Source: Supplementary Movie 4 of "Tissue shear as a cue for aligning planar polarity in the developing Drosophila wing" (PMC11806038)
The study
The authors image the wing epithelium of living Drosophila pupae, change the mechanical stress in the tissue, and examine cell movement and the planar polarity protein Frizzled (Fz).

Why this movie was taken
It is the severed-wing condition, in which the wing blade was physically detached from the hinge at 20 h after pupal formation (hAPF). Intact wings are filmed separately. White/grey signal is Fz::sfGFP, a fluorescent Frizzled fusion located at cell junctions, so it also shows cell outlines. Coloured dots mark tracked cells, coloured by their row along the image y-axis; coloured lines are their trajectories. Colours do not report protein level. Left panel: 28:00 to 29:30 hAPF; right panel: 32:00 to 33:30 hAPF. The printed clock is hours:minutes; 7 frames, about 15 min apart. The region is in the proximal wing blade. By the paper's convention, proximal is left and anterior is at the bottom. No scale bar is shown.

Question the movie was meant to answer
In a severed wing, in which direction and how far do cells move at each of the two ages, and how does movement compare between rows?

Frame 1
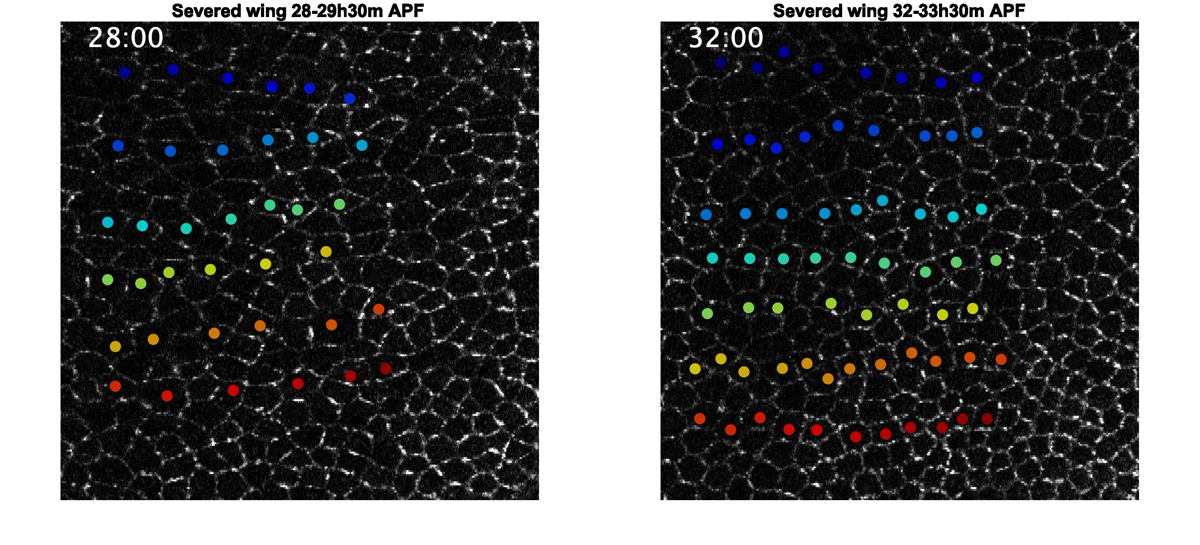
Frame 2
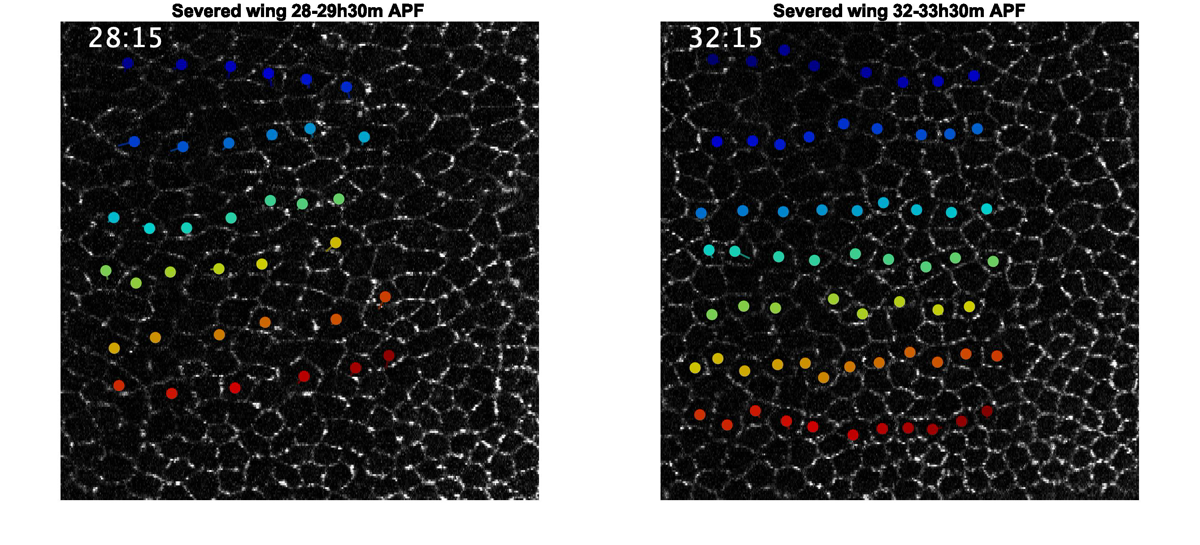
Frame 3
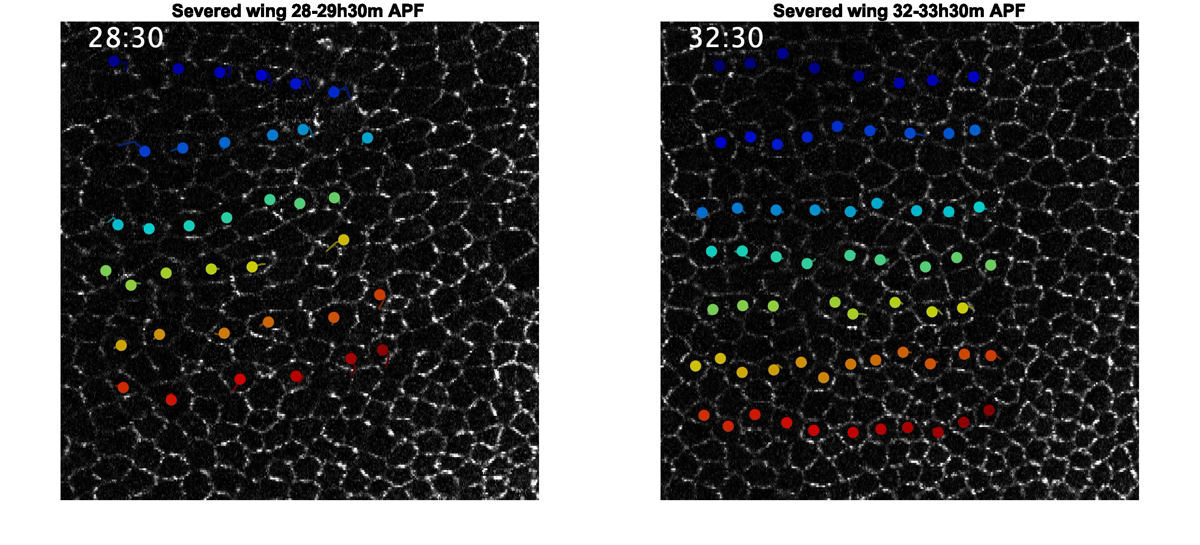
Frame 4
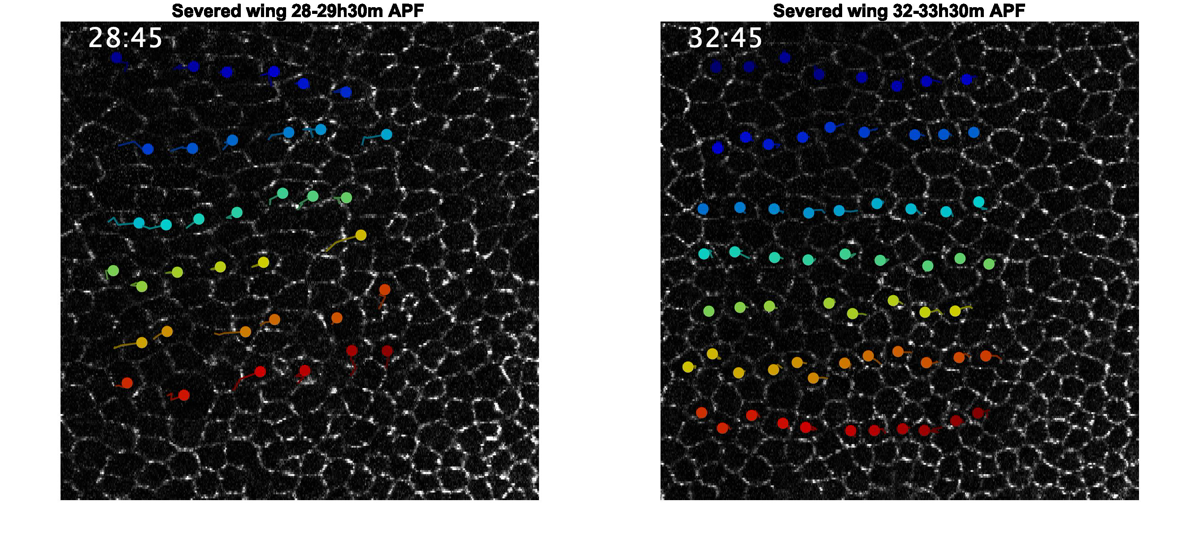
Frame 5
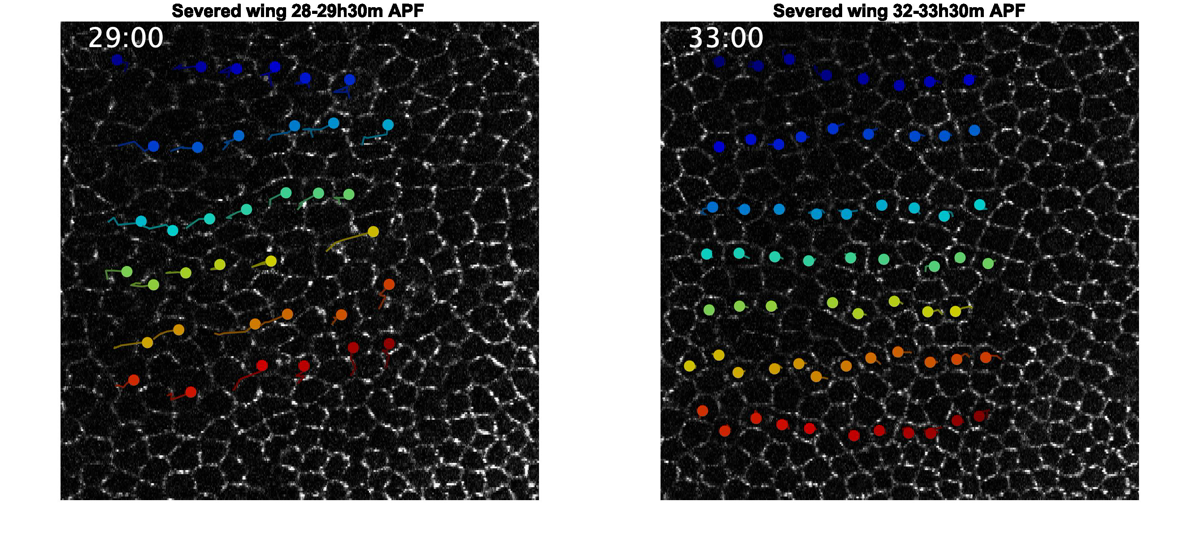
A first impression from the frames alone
The apparently still 32 h blade may be slowly shortening along its proximal-distal axis. Seen: by my approximate reading of the end dots, every row is as short or shorter at 33:30 than at 32:00. The posterior rows change by about 0-5%, the fifth from the posterior side by about 8%, and the two most anterior by about 5%. In most rows the proximal end moves slightly distally while the distal end moves proximally. In the three anterior rows the shortening builds up over successive frames instead of reversing. Pure translation or whole-wing drift cannot shorten rows. The notes averaged displacement per row, so opposing ends cancelled and the sheet looked near mechanical balance. Inference: without the hinge, the tissue may still be contracting or relaxing around a nearly stationary zone, so low net flow need not mean no deformation.

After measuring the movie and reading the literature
Detached fly wing region slowly shortens lengthwise
In the one detached fly wing filmed at 32 hours, the imaged patch looked almost still but shortened by about 3% along the wing's length in 90 minutes while its tracked cells became smaller and rounder; a tilting wing could look the same and could not be ruled out.

The limits come first: one severed wing at 32 h, no z-stacks, no force measurement, no T1 counts. So a tilting blade is not excluded, and the cause is inferred.

A wing blade cut from its hinge at 20 h looks almost motionless at 32 h, but the imaged patch is not at rest. All 7 of 7 marked rows end shorter; 4 of 7 do so clearly (over 2 standard errors on a row fit), and one is flat. All 66 dots give -3.7±0.6% along the proximal-distal (PD) axis in 90 minutes. Matching junctions with dots masked gives -3.1±0.4% along PD and -0.2±0.3% across it, recovering synthetic warps. The anterior bias is right (-4.0 against -2.0%), but shortening is strongest proximally; the distal half (-1.0±0.9%) is not different from zero.

In 164 of 264 cells tracked throughout, total apical area fell by 4-5% and PD elongation by about a quarter. That is enough to cover the tissue strain, so net neighbour exchange is not required. The untracked average of all cells agrees in sign but is weaker.

At 32 h, 3 of 3 intact panels do not shorten, while dpy-RNAi, also under low stress, does (-5.5%, in both axes). Two results weaken specificity: intact distal wing at 28 h shortens slightly (-1.7±0.4%), and cell eccentricity falls from 28 to 32 h in control wings too, by more than in severed ones. Tilt would mimic the strain and the cell changes; uneven strain and steady sharpness argue only weakly against it.

Much of this is expected. The authors report distal retraction and falling severed-wing cell area between 28 and 32 h. Etournay et al., the nearest paper opened, found negative PD shear and small cells in a hinge-severed wing. What remains is the signed local PD strain at 32 h: Fig. 4g averages along rows, Fig. 4h and Supp. Fig. 5h plot other components, and dvx/dx is plotted without severed wings and called negligible. Fig. 8 was not opened.

A lead, not a finding: averaging absolute 15-minute gradients may mostly count jitter at this age. My rough copy gives 0.21 per h here, against signed values of -0.01 to -0.02. Against it, that copy still ranks wild-type proximal (0.29) above severed, and in direct first-to-last matching PD shortening and row shear are equal within error. Signed gradients on the authors' three severed wings, with z-stacks checked for tilt, would settle both points.

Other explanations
1) Tilt or curling of a free blade in a projected stack, about 23%; not excluded. It would shrink x, spare y and make cells look smaller and rounder, just as seen. From flat, 3% needs about 14 degrees, less if already inclined. Against, weakly: strain is uneven and brightness and sharpness are steady; local curling at the cut side would also give uneven strain.
2) Dot placement in end cells: about 1%. Dot-masked matching and trimmed rows still shorten.
3) Drift or zoom: about 1%. Drift makes no gradient; zoom would be isotropic. Rotation (about 0.02 rad) affects length only at second order.
4) PD-shortening rearrangement as main driver: about 4%; tracked rounding alone covers the shear, but T1s were not counted.
5) Ordinary development common to all wings: about 3% as the whole cause at 32 h (0 of 3 intact panels), but WT distal 28 h shows a smaller version, and cell rounding from 28 to 32 h is shared.

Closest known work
Nearest: PMC4574473 (Etournay 2015, passages opened). In the wing severed between hinge and blade, PD shear stops and becomes negative by 20 hAPF; average cell area is about 10 versus 15 um2 when PD stress is weakened. Same: unloaded blade, negative PD shear, smaller cells. Differs: cut at about 15.5 rather than 20 hAPF; no local strain at 32-33.5 hAPF in the passages read (its figures were not opened).
PMC11806038 (source, opened): distal retraction, falling area and eccentricity.
PMC7617321 (passages opened): tension release near 16-20 hAPF and polarized cell behaviours; different age and question.
PMC10843330 (abstract only): PCP mutants and wing mechanics.
Left as new: only the size and place of the signed PD strain in one severed wing at 32 h, with matching cell area and shape change.

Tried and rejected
End-dot placement, drift, zoom and gross focus change. Cell decomposition is too sparse in WT proximal 32 h (16 cells; rounding -0.024±0.014, similar to severed), severed 28 h (40) and WT distal 28 h (59). PIV failed in dpy-RNAi 24 h (motion beyond search range; dots -6.9±1.0) and disagrees with dots in dpy-RNAi 28 h (-5.4 against -1.8) and severed 28 h (-6.5 against -2.7). In fast WT panels PIV shear changes with search range (WT 24 h -18.4 against -11.4), so those values are not used. T1 counts and z-tilt were not tested.

